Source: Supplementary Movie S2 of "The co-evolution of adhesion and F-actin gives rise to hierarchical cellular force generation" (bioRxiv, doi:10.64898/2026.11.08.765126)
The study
The authors film cultured cells on fibronectin-coated micropillars, on flat substrates patterned with small fibronectin islands, and on uniformly coated substrates. They ask how adhesions, the actin cytoskeleton and contractile force relate to one another in space and time.

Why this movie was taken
It is a high-speed, high-resolution recording for studying actin movement near an adhesion site. It shows part of the edge of a mouse embryonic fibroblast spreading on a soft (PDMS) flat substrate with a fibronectin micropattern (pattern not shown). Green is GFP-paxillin, an adhesion protein; magenta is tdTomato-Tractin, which labels F-actin; overlap looks white. Airyscan confocal, single panel. Actin was imaged every 1.6 s in bursts of 20 frames, with paxillin imaged between bursts, about every 30 s, so green updates less often. The fixed red rectangle marks the region used to make a kymograph (space-time plot). Printed clock apparently min:s, from 00:00 to about 31:17. Scale bar 2 µm.

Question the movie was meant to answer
How do the paxillin and F-actin signals in and around the marked region change over time, and how does actin move there?

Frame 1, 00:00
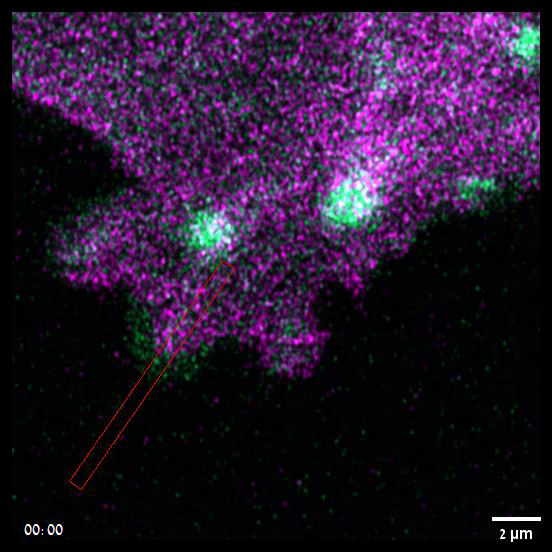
This fibroblast edge is a protruding actin network that has to find places to grip. In spreading fibroblasts, actin typically polymerises against the leading membrane and flows rearward, driven by membrane resistance and myosin II. Where integrins bind fibronectin, talin and vinculin couple them to that flow and paxillin joins as a scaffold, so the adhesion resists the flow, transmits force and can organise actin into bundles. The recording will test how local actin flow and organisation relate to paxillin assembly.

At this moment the cell already holds a few compact paxillin clusters. The two most prominent are about 2 µm across and nearly 6 µm apart, and probably sit on fibronectin islands. F-actin overlaps both and is enriched on the cell-body side of the larger one, perhaps an early bundle. Elsewhere it forms a diffuse meshwork without clear stress fibres. Beyond the smaller cluster the cell extends irregular, thin lobes, and the marked strip runs from there across the edge into cell-free space, with no compact paxillin cluster along it yet. Faint paxillin signal fringes the actin at one lobe tip; because the channels were not taken simultaneously, this may reflect edge movement rather than a nascent adhesion. Flow cannot be judged from one frame.

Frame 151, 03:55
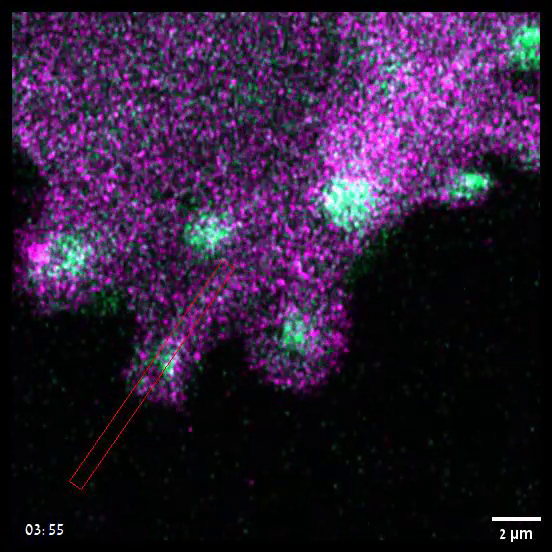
The fibroblast is probing beyond its established adhesions and beginning to anchor its lobes. The lobes repeatedly extend, narrow and widen within tens of seconds. The marked one first pushes several micrometres outward along the strip, then thins to an actin-dense strand by about 01:30. It pulls its tip back by about 02:15 without fully withdrawing and then broadens again, so its outer part was probably already weakly attached. Paxillin gathers there into a small, fairly stationary cluster, and similar clusters strengthen in the lobes on either side. Neighbouring clusters lie about 5–6 µm apart, which supports capture by fibronectin islands, presumably through integrin engagement and scaffold recruitment.

F-actin remains diffuse around these young clusters, whereas behind the larger, older one it forms a more distinct band toward the cell body. A compact paxillin cluster therefore appears here before any obvious actin bundle. The edge beside the older adhesion advances, then retracts into a concave arc, suggesting tension between anchors. Fleeting paxillin fringes match where the actin edge lies about half a minute later, so they reflect the interval between channels rather than new adhesions. While the lobe itself moves this much, a steady actin flow cannot be separated from edge movement.

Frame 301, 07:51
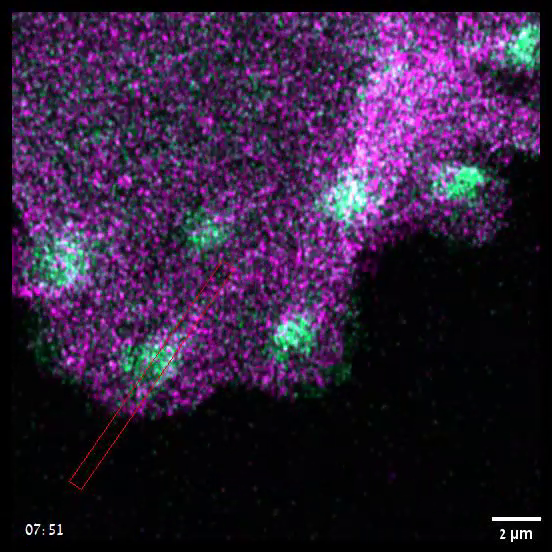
The fibroblast is turning separate probes into a continuous lamella held by several adhesions. Between 04:36 and 05:14 the marked lobe and its neighbour merge as actin network fills the cleft between them, probably by Arp2/3-driven polymerisation. The gap on the other side fills less steadily, partly reopening before it closes by 07:51. The outermost margin gains little ground, staying within about 2 µm of the front clusters.

In the strip, the paxillin cluster broadens from about 1 to 2 µm without sliding rearward, consistent with recruitment over a fixed fibronectin island. F-actin there still lacks a clear bundle, but relative to the cell-body meshwork its density just behind the cluster has begun to rise, by about a fifth, while paxillin strengthens. Actin therefore seems to accumulate alongside paxillin even though it is not yet aligned. The older adhesion shows a later arrangement: its actin band condenses and sharpens toward the cell body while its paxillin grows no further and even dims slightly. The cluster just behind the strip loses paxillin without gaining a clear bundle. It may be disassembling as the edge moves beyond it, perhaps because it bears little load, although force is not measured here.

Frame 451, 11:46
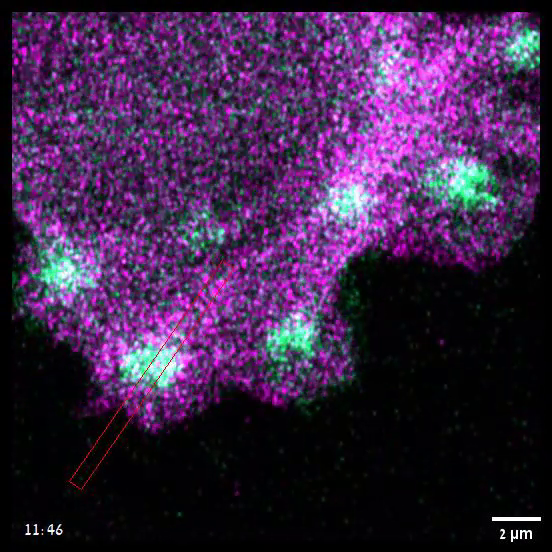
The fibroblast is reinforcing the marked adhesion and accumulating actin there in step with it. Paxillin brightens fairly steadily over the four minutes while staying in place. F-actin over the cluster and on its cell-body side climbs along nearly the same curve, with the two half-way through their rise within about a minute of each other near 09:00–10:00. By 11:05–11:46 the actin forms a broad, faint band running obliquely inward. The amount of actin thus tracks the amount of paxillin, while its alignment into a band comes later, probably as the adhesion engages and retains filaments. A weak inward drift of actin texture, at most about 0.5 µm/min, is just detectable behind the cluster.

The neighbouring front adhesion is further along: by 09:50 an actin band links it to the older adhesion along a concave edge. A protrusion beyond that edge at 10:28 is gone by 11:05, consistent with contraction between anchors, though tension is not measured. The older adhesion's own band broadens and loses contrast by 11:46, so bundling is not a one-way process. The cluster behind the strip loses paxillin only slowly now, still consistent with disassembly.

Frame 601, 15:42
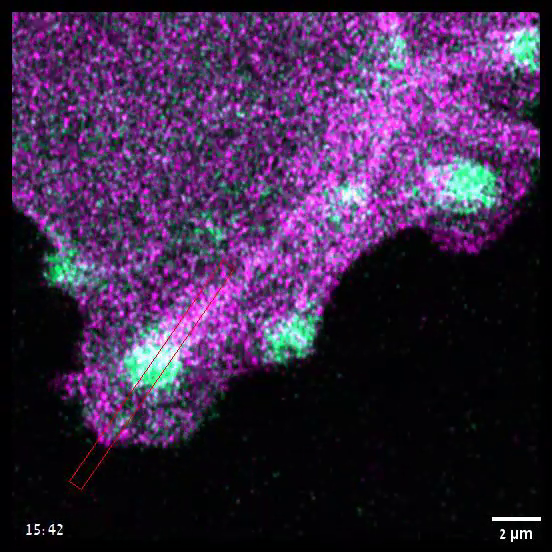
The marked adhesion has become an organising site for actin and divides two behaviours of the network. Between about 12:30 and 15:42 its faint inward band sharpens into a denser bundle about 1.4 µm wide, running along the strip toward the older adhesion, while paxillin stays compact and fixed. F-actin overlaps paxillin mainly on the cell-body side. The lobe in front remains a meshwork that repeatedly advances and withdraws, and from about 14:12 an F-actin-rich patch in it travels inward at 2–3 µm/min, fading by 14:57 near the outer margin of the paxillin. Behind the adhesion only a weak drift of a few tenths of a micrometre per minute is detectable. This fits work on spreading fibroblasts in which fast lamellipodial flow did not pass behind focal adhesions (PMC2535565). Talin, vinculin and myosin II probably hold and align the filaments, though none is imaged.

Around it, the fibroblast loses weakly held edge. The lobe beyond the neighbouring front adhesion withdraws, leaving that adhesion at the end of a smooth arc. After 14:23 a second arc forms on the opposite side, retreating to a flank adhesion whose paxillin shrinks. This fits contraction between anchors, although reduced protrusion could contribute. The older adhesion loses paxillin while actin still passes over it, so a bundle nearby does not guarantee that paxillin is retained.

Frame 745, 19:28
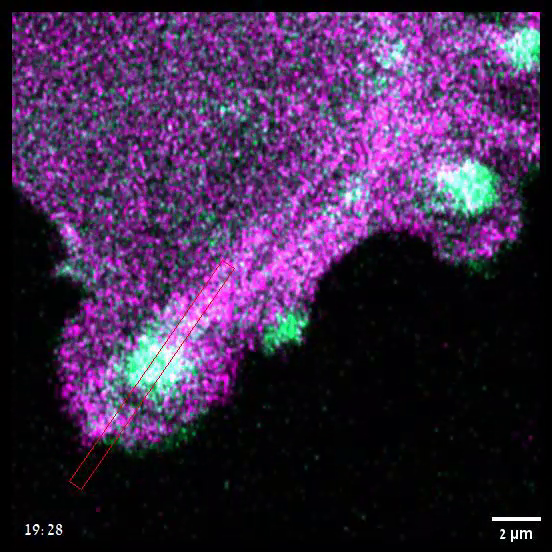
The fibroblast is concentrating its actin into one main axis running through the marked adhesion, while the lobe in front keeps sending actin back toward it. The bundle behind that adhesion is about 1.4 µm wide until about 16:00. It then widens to more than 2 µm by 18:00, a broad band passing over the older adhesion, probably as neighbouring filaments are drawn in. In the front lobe, F-actin-rich patches move inward at about 16:00–16:45 and 17:42–18:20, at roughly 2–3.5 µm/min, and fade close to the outer margin of the paxillin. Newly assembled network is therefore carried rearward in pulses linked to edge cycling, and no such fast movement continues past the adhesion. The paxillin core stays in place and is too bright on this display to judge further gain, but the patch lengthens inward along the strip, overlapping F-actin, perhaps because the adhesion is elongating along the pulling direction.

Other anchors weaken. The neighbouring front adhesion shrinks, and by 19:28 its paxillin sits at the very margin with little F-actin over it, suggesting that actin can leave before the scaffold disperses. The flank adhesion fades to a trace beside a notch in the edge. The lobe in front of the marked adhesion bulges toward that flank by 19:28, while the large adhesion at the far end of the concave arc stays bright as its lobe cycles, so protrusion continues around stable anchors.

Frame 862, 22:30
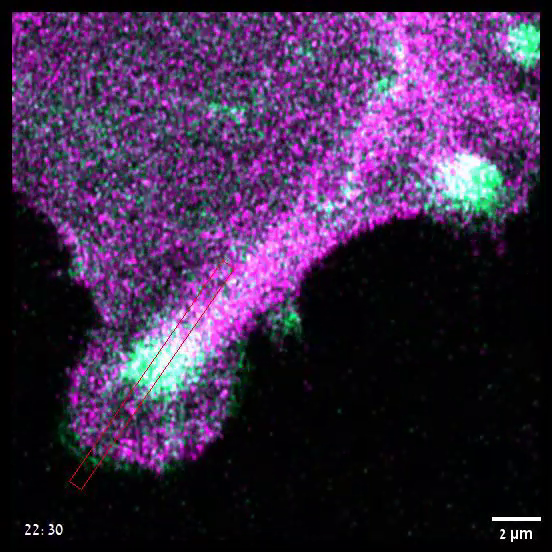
The fibroblast is narrowing its edge onto fewer anchors and drawing actin into a single cable behind the marked adhesion. Further into the cell, the fan of F-actin strands condenses between about 20:59 and 22:30, while the flank edge pulls inward and leaves the front lobe joined by a neck. Paxillin at the marked adhesion stays bright and extends a little inward, overlapping F-actin most where the cable inserts. This fits myosin-driven bundling against a resisting anchor, though neither myosin nor force is imaged. No consistent axial drift of actin is detectable in the cable itself, so it condenses without measurable sliding, although slow flow in so dense a band would be hard to see.

The neighbouring front adhesion shrinks to a faint remnant just outside the smooth arc without being dragged far inward, strengthening the view that actin leaves before the scaffold fully disperses. The flank trace is gone, and the older adhesion breaks into weak fragments beside the cable. The lobe beyond the far bright adhesion collapses to small tags after 21:30, yet its paxillin persists, so that anchor outlasts its protrusion. The marked lobe instead shrinks around 20:59, then regrows as a meshwork, so assembly continues ahead of the cable.

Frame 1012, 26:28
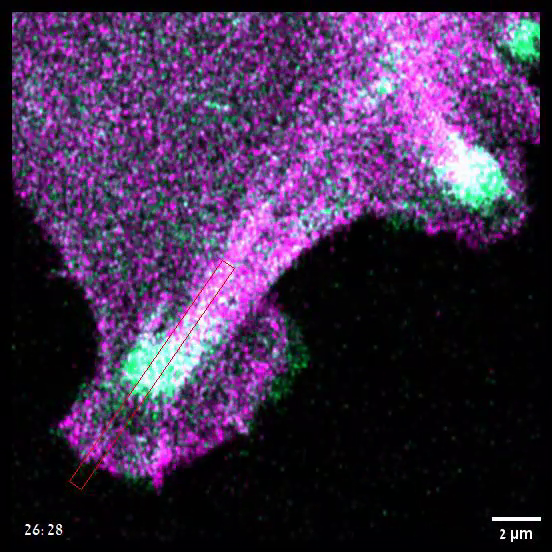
The fibroblast is now building a second actin axis, at the far bright adhesion. From about 23:00, and clearly by 24:20, an F-actin band condenses from that anchor into the cell body, and its paxillin patch elongates along the band, with actin overlapping mainly its inward end. Here the inward bundle appears several minutes after that anchor became bright, probably as myosin aligns filaments against a fixed anchor.

At the marked adhesion, paxillin stays in place and its overlap with F-actin reaches further inward, supporting elongation along the cable. In the lobe ahead, another F-actin-rich patch moves inward from about 24:30 to 25:30 at roughly 2–4 µm/min and fades before the paxillin, so fast rearward movement is still confined to the front. The cable loosens by 25:48–26:28 into an inner strand and one following the concave edge, so tension may now be shared between them.

The neighbouring remnant loses its paxillin by about 24:50, leaving a thin actin thread that persists until about 26:00. The front lobe advances sideways by 24:20, withdraws, then covers that site by 26:28 without a compact paxillin cluster, so renewed contact has not yet rebuilt the adhesion.

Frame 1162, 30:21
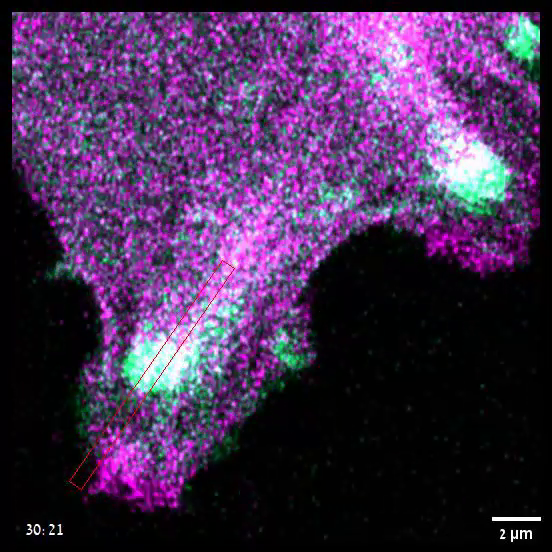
The fibroblast is regaining grip where the neighbouring adhesion had disappeared. Faint paxillin gathers inside the returned lobe from about 28:00 and forms a small compact cluster by 30:21. It lies about 5.5 µm from the marked adhesion and within about 0.5 µm of the lost cluster, suggesting that integrins have re-engaged the same fibronectin island. The lobe's margin withdraws between 29:43 and 30:21 but stops close to this cluster, so it may already hold the edge. F-actin around it is still a meshwork, so here too a compact paxillin cluster appears before a bundle.

Behind the marked adhesion, the cable is dense until about 27:44, then loses contrast as it dims and the surrounding meshwork brightens. Its paxillin core stays bright and fixed, while the inward extension becomes more diffuse. Cable filaments are probably dispersing or turning over, perhaps as tension falls, so the adhesion does not depend on a tight bundle from minute to minute. The concave edge beside it fills outward, which fits weaker inward pull or renewed polymerisation. The far adhesion keeps its actin band, though this too is weaker and broader by 30:21, with a faint inward drift of a few tenths of a micrometre per minute along it. In the marked lobe an F-actin-rich patch again moves inward at about 2–4 µm/min around 26:40–27:20, without passing the adhesion.

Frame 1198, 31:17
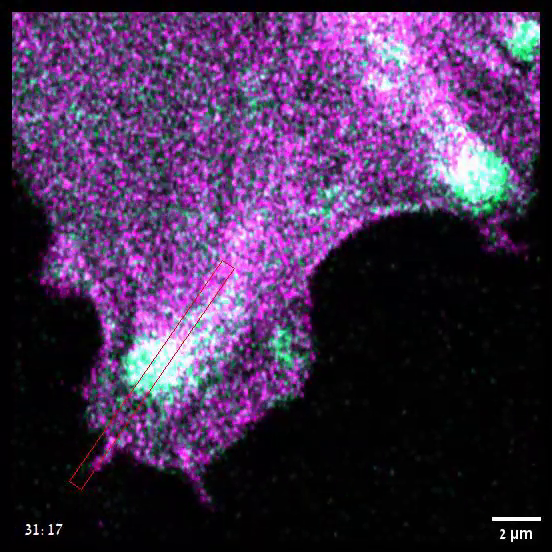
The fibroblast is pulling in its unanchored front while the adhesions behind it hold. By about 30:52 the dense F-actin at the tip of the marked lobe is gone. Its margin ends up about 2 µm further back, between two thin actin spikes. These are probably retraction fibres, although one tip shifts as the margin withdraws, so it may be a filopodium. The far lobe also shrinks to a tag within about 30 s, leaving a smooth arc that ends at its adhesion, consistent with contraction between anchors or loss of protrusive actin.

Paxillin at both large adhesions stays put, and F-actin still overlaps mainly the cell-body side, where the bands attach. The recovering cluster persists without clearly strengthening, while the edge fills in around it and the old flank site sends out a small lobe. Protrusion is therefore local, and gripping sites outlast each cycle. The movie thus ends with a mobile front ahead of fixed adhesions, the arrangement expected if adhesions hold back the inward movement of actin.

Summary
A fibroblast edge grips matrix at discrete sites, where adhesions can resist actin flow and organise filaments. This flow-coupling mechanism is known from other work. Here, at 00:00, the marked strip crosses a meshwork lobe without a compact paxillin cluster. A small cluster forms there by 03:55, broadens by 07:51 and brightens in place by 11:46, probably on a fibronectin island. F-actin density at and behind it rises nearly in parallel, within about a minute, while visible alignment comes later: a faint band at 11:05–11:46, a denser bundle by 15:42, and a single cable around 22:30. The cable later splits and loses contrast, while the paxillin core persists to 31:17. The far adhesion gains its inward bundle at about 23:00–24:20, minutes after it became bright. Other anchors fail: the flank and neighbouring adhesions disappear, and the edge draws into concave arcs, probably through contraction between surviving anchors. Lobes keep advancing and withdrawing ahead of the stable adhesions, and a new cluster appears at the lost neighbour's site by 30:21.

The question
The movie answers much of this. Paxillin is absent from the strip at 00:00, compact by 07:51 and near its plateau by about 15:00. F-actin follows almost the same time course, half-way up at about 09:00–10:00 with paxillin, and then becomes an aligned band that overlaps paxillin mainly on the cell-body side. At 31:17 the band is diffuse but the paxillin core remains. In the lobe in front, F-actin-rich patches move inward in pulses (about 14:12, 16:00, 17:42, 24:30 and 26:40) at roughly 2–4 µm/min and fade near the outer margin of the paxillin. Behind the adhesion, movement is much slower: a weak inward drift of at most about 0.5 µm/min between about 08:00 and 18:30, and none detectable later. The marked adhesion thus sits between fast and slow or undetectable actin movement, as seen in other spreading fibroblasts (PMC2535565). Speed over the adhesion itself is not resolved. Limits: the movie is noisy, displayed paxillin was recorded about half a minute after the start of its actin burst, and the brightest paxillin saturates. Force was not measured here.

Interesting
1. Early paxillin did not predict survival. At 07:51 the neighbouring front adhesion looked at least as bright as the marked one, yet its paxillin was gone by about 24:50. Sustained actin linkage may select survivors. Confidence is low to moderate, with few adhesions. Test by tracking many adhesions with traction measurements, or by cutting a bundle with a laser.

2. Adhesion and actin rise together but can separate later. The neighbour kept paxillin with little F-actin over it at 19:28, the older adhesion lost paxillin while actin crossed it, and the marked core outlasted its tight cable. Paxillin retention may depend on molecular linkage or load history rather than nearby bundle density. Confidence is moderate; thin actin could be missed. Test with talin or vinculin tension sensors and brief myosin inhibition.

3. Paxillin reassembled at the lost neighbour's site within minutes of the lobe's return. Persistent fibronectin may suffice, or leftover integrins may speed regrowth. Confidence is high for reappearance, low for memory. Test by imaging integrin and the pattern together, and comparing assembly times on used and fresh islands.

